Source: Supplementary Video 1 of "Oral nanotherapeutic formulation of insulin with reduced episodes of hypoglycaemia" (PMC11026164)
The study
The authors attach insulin to silver sulfide quantum dots (QD-INS), coat them with a chitosan/glucose polymer (CS/GS), and test this as an oral insulin in human gut tissue, worms, rodents and baboons.

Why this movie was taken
It is the live-imaging test of how the particles behave on human intestine. Small duodenum biopsies from patients having routine endoscopy were glued to an angled stand in 37 °C Krebs buffer. Hoechst 33342 (DAPI channel) marks nuclei; Alexa Fluor 488 (FITC channel) marks the coated particles, QD-INS(488)–CS/GS, added at t = 0 (1:200). The colour key is not given; cyan appears to be Hoechst and magenta the particle label. Cell outlines are not stained. Single panel, wide-field, ×63; printed clock 0.00 to 10.25 min, 42 frames, so about 15 s apart. Scale bar 20 µm.

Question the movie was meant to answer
Where is the particle fluorescence relative to the cells of the tissue, and how does its distribution change over about 10 min?

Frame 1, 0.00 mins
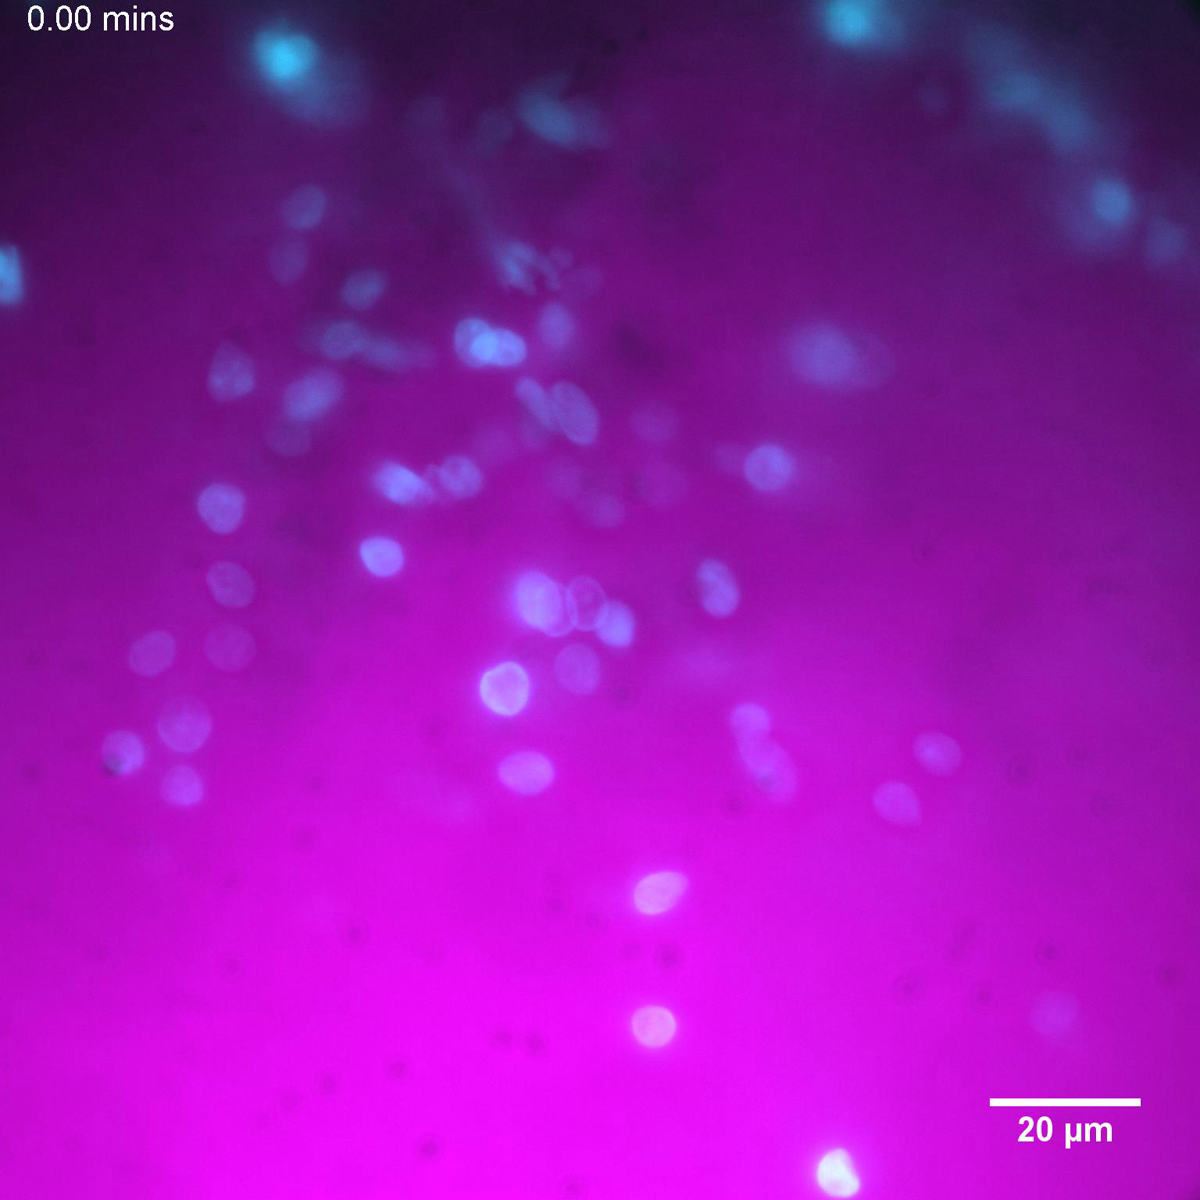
This is living human duodenal lining, where a single sheet of absorptive enterocytes and mucus-secreting goblet cells, sealed by tight junctions, covers a core of capillaries and immune cells. A swallowed protein such as insulin is normally digested or stopped at this barrier. The coated particles must pass mucus, then enter cells or slip between them; in other work, positively charged chitosan sticks to mucus and cell surfaces and can loosen tight junctions. The experiment asks whether the particle label gathers on, in or between cells within minutes.

At the start, the particles appear to be mostly a bath around the tissue: Alexa 488 forms a smooth haze, strongest where nuclei are sparsest and fading toward a blurred row of nuclei that may be a tissue edge. No puncta, cell outlines or junction-like lines stand out. Hoechst shows scattered round to oval nuclei, about 5–7 µm across and at several depths, rather than the regular row of a side-on epithelium, so their cell types are uncertain. A few brighter nuclei may be condensed or simply better exposed to dye. Because wide-field imaging adds light from above and below, haze over a nucleus does not show uptake.

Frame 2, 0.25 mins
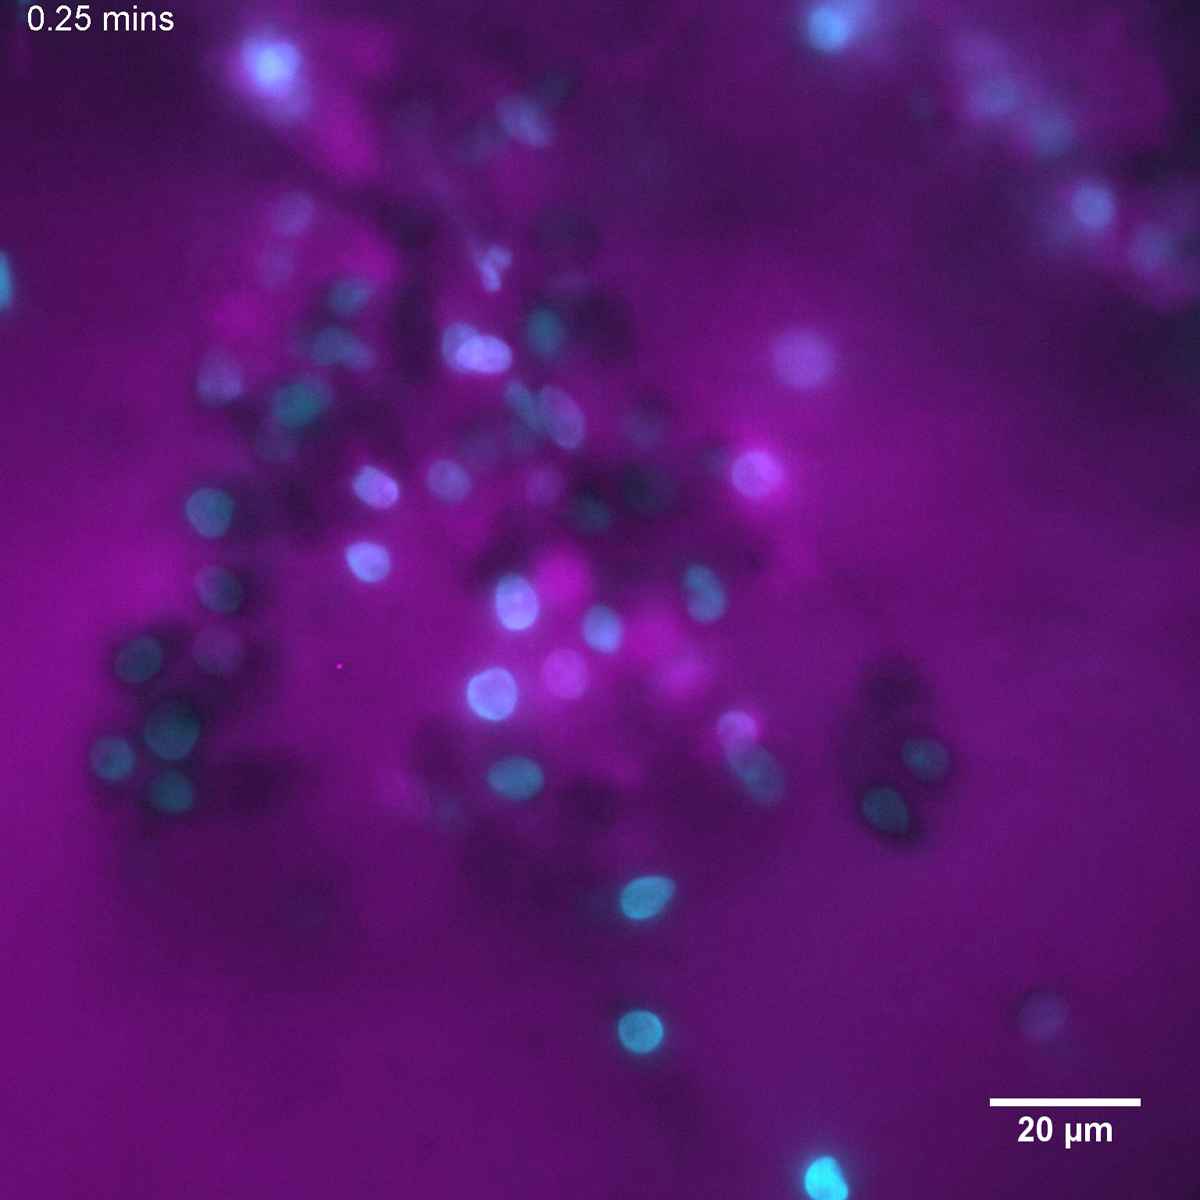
The bath's particle label drops sharply within 15 s while Hoechst stays roughly steady, and the cells now show through. The added dose is probably mixing and diluting, though a change in exposure or display scaling could look the same. This is therefore not evidence that tissue has absorbed the label.

The cells now differ. Around several nuclei, including the cluster and pair at the flanks, Alexa 488 is lower than in the surrounding fluid, leaving cell-sized shadows, as expected if intact membranes still exclude the particles. Among the central cells, soft patches of label lie beside nuclei, and one nucleus is itself filled with signal. Endocytosis rarely delivers cargo to a nucleus this fast, so leaky, biopsy-damaged cells, loose dye or autofluorescence are likelier; out-of-focus light may add to it. One isolated speck could be an aggregate.

The lack of cell-scale pattern at 0.00 probably reflected masking by haze, not uniform distribution.

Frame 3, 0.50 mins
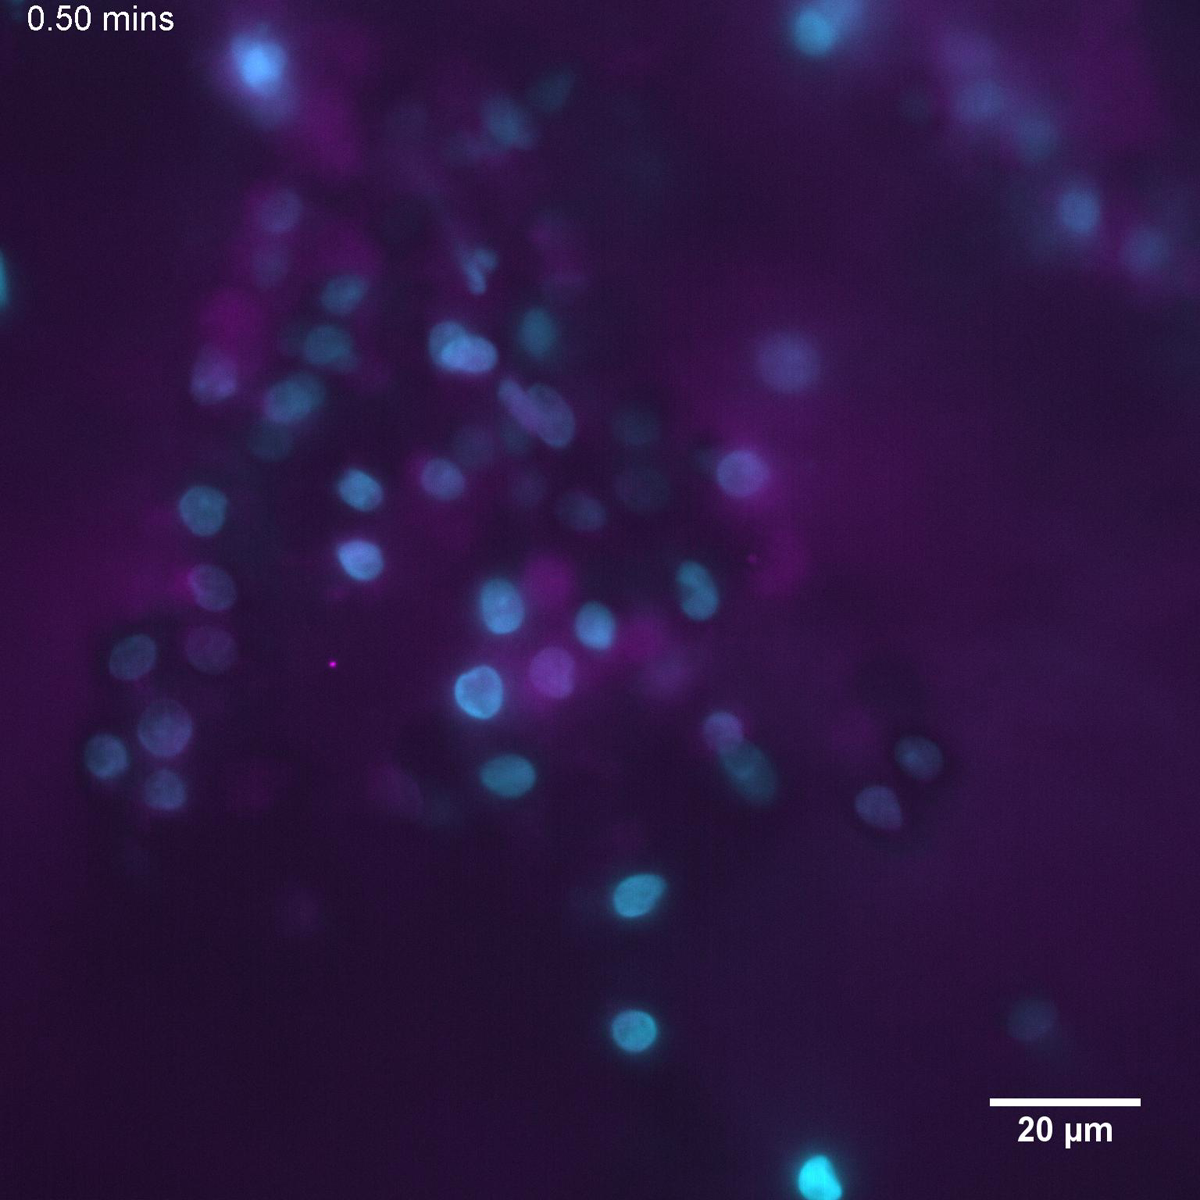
The fluid keeps losing particle label, but many nuclei now stand slightly above their surroundings. The haze halves again while Hoechst stays comparatively steady, so continued mixing and washout of the dose is likely, though changed exposure or scaling remains possible. Soft patches persist among the central cells, and faint label hugs one side of a few nuclei, as expected for particles stuck to a cell surface or held in cytoplasm; wide-field light cannot separate the two.

The isolated speck shifts about 1 µm, in step with nearby nuclei. A free nanoparticle would probably wander many micrometres in 15 s, so this one, likely an aggregate, is tethered to mucus or tissue.

The flank cells change from whole-cell shadows to a weakly label-positive nucleus inside a margin that is still darker than the fluid, clearest around one of the pair. The isolated lower nuclei show the same weak tint. Particles kept out by the membrane should not reach the nucleus first, so freed dye or out-of-focus light is likelier than endocytosis. In other work, loosely held dye spread through whole cells while particle-bound dye stayed in vesicles (PMC3188558).

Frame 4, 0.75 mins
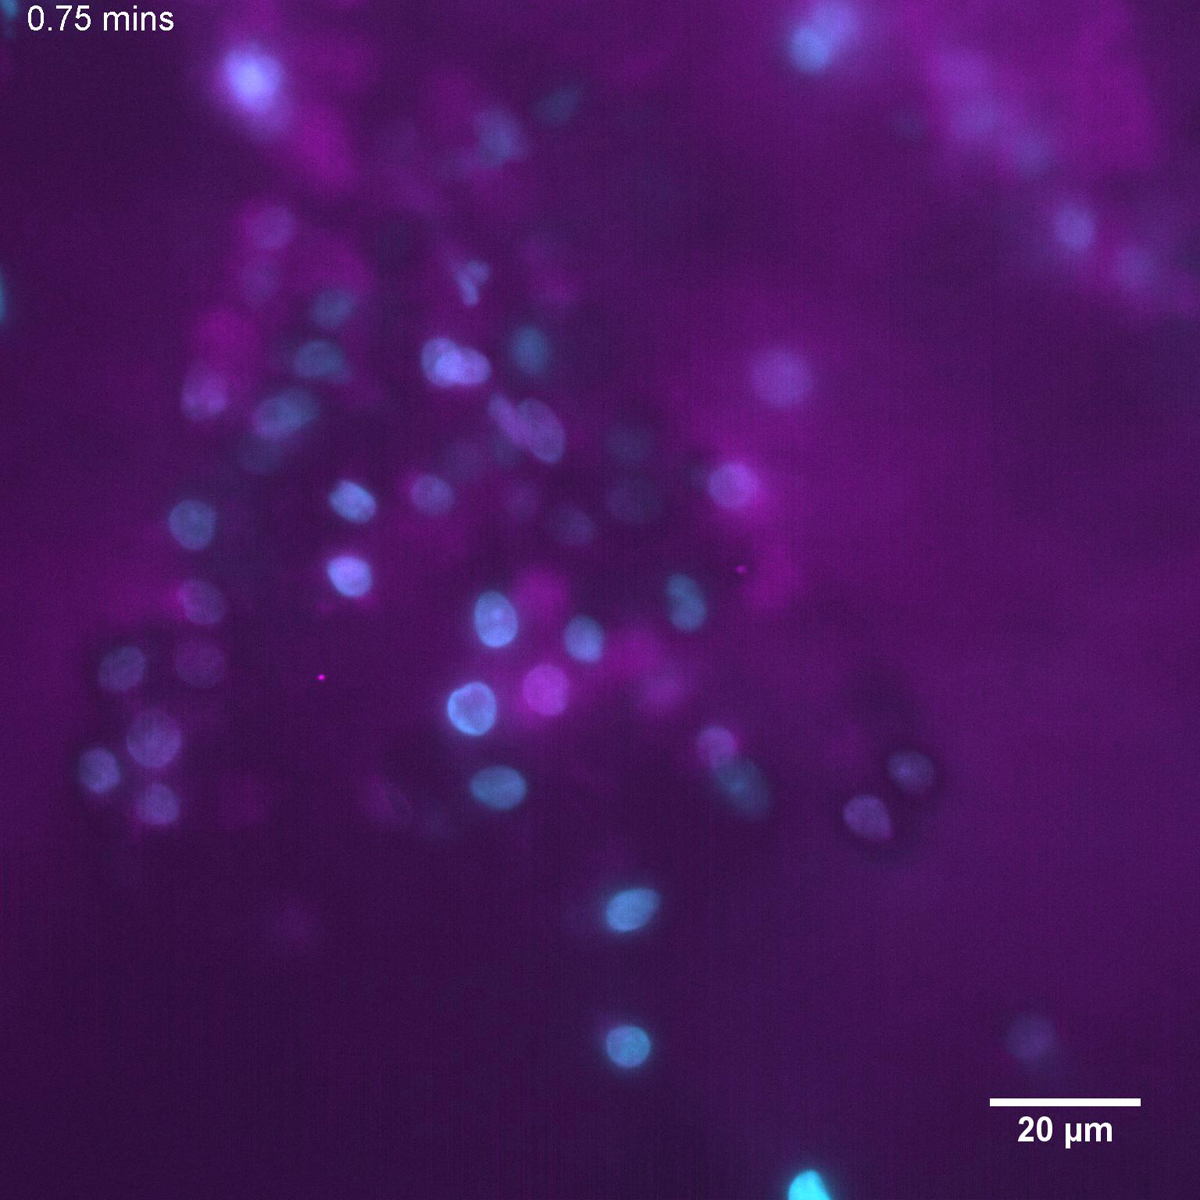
The particle label rises again in both the fluid and the tissue, so a second pulse of the added dose may be reaching this region by uneven mixing. A change in exposure or display scaling would look much the same. This reversal weakens my earlier reading of steady dilution and washout. Patches beside the central nuclei and the label-filled nucleus brighten too, but largely along with their surroundings, so selective uptake is not shown.

Around the pair at the flank, dark margins still stand out against the brighter fluid, which supports exclusion from the cell body. Their nuclei are brighter than these margins, an odd pattern for endocytosed particles, which should first collect in cytoplasmic vesicles. Overlying haze or dye leakage is possible; Hoechst bleed-through alone fits poorly, because some of the brightest nuclei are only weakly tinted.

The tissue slides about 2 µm, and the bright speck and a fainter second one both move with it, strengthening the case that these probable aggregates are tethered.

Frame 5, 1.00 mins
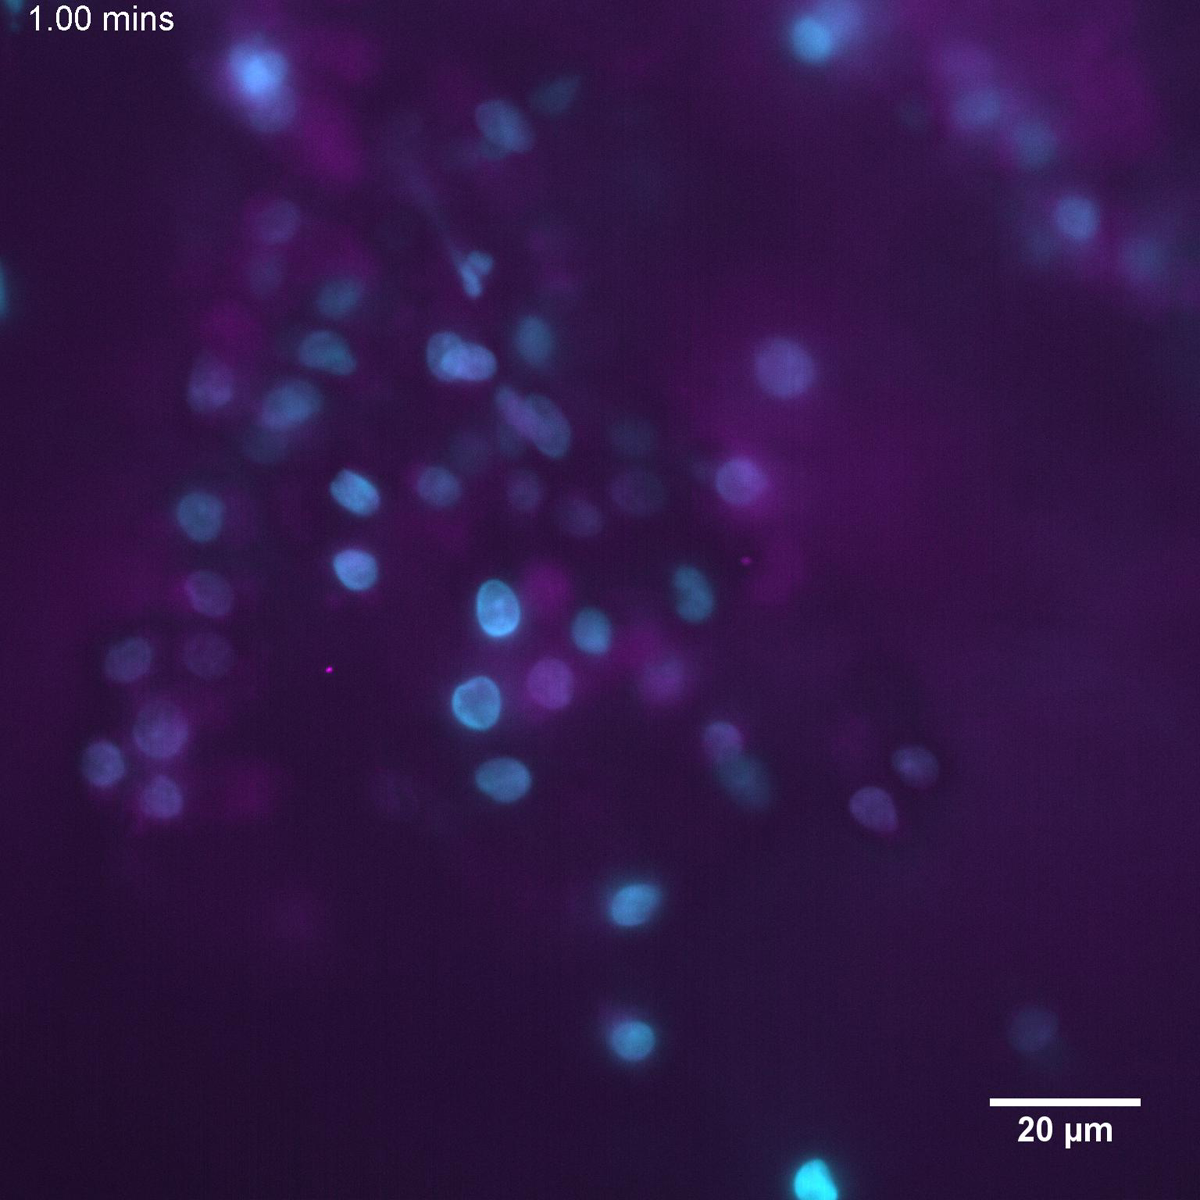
The cells keep their label excess as the bath falls: the brightening at 0.75 reverses within 15 s, yet the nuclei of the flank pair, the cluster and the lower cells stay as far above their surroundings as before, or slightly further. A rise and fall this brief makes my second-pulse reading less secure; a fluctuating bath, focus or exposure fits as well. The tethered specks stay bright while the haze falls, which mildly favours a real change in the fluid, although sharper focus could preserve them.

The central cells differ. The label-filled nucleus, the large nucleus beneath the lobed one and the lower of the two brightest central nuclei lose part of their excess, so some was probably light from overlying fluid. The upper of the two brightest keeps its own. Strong Hoechst easily hides such label in an overlay.

The small lobed nucleus carries a Hoechst-positive strand about 15 µm long, which was already faintly present at the start and is clearer here. It could be stretched DNA from a damaged cell.

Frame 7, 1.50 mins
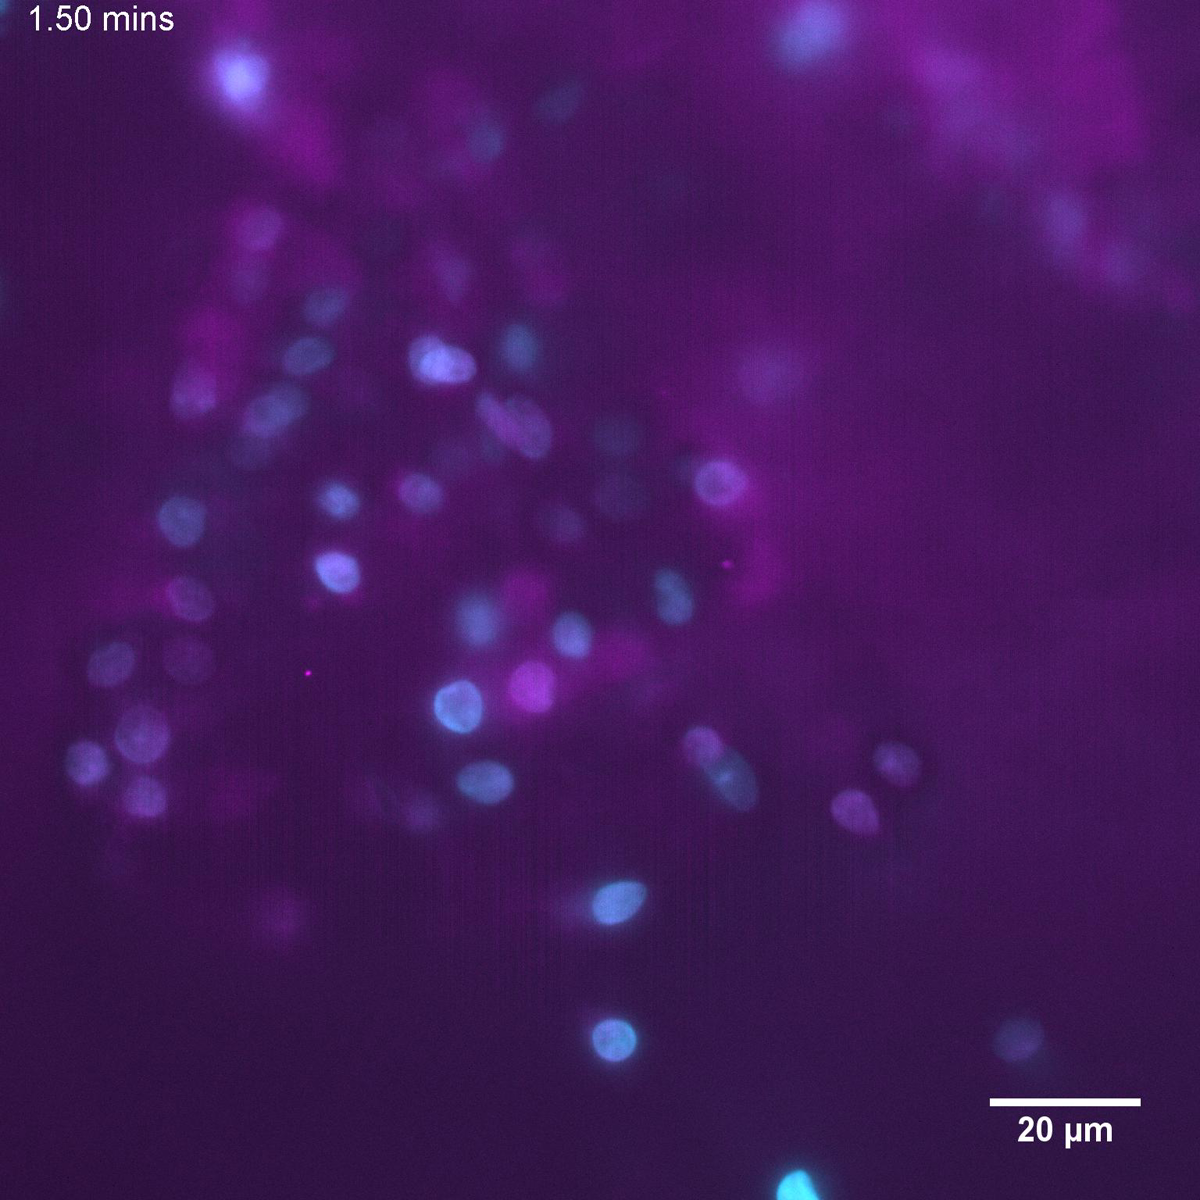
The tissue shows no clear uptake in this interval. Particle label stays low at 1.25, then jumps at 1.50 in the fluid and over nearly every cell at once, and most nuclei keep about the same proportion to their surroundings. Endocytosis or junction opening would build up cell by cell, so a bath fluctuation or a change in gain is likelier. This repeat of the 0.75 surge makes a simple "second pulse" less convincing.

Cells still differ beneath this shared rise. One of the flank pair keeps a dark margin, consistent with particle exclusion from its cell body; around the other it has filled in. The label-filled central nucleus brightens while keeping a sharp nuclear outline, so its signal is hard to explain by overlying haze alone. Because nuclear pores largely block coated particles, freed dye in a leaky cell, or autofluorescence, remains more plausible.

The biopsy drifts sideways about 2.5 µm, specks included, and also moves through focus, probably by settling: some nuclei blur while others sharpen. The strand fades as its lobed nucleus blurs, so its visibility follows focus.

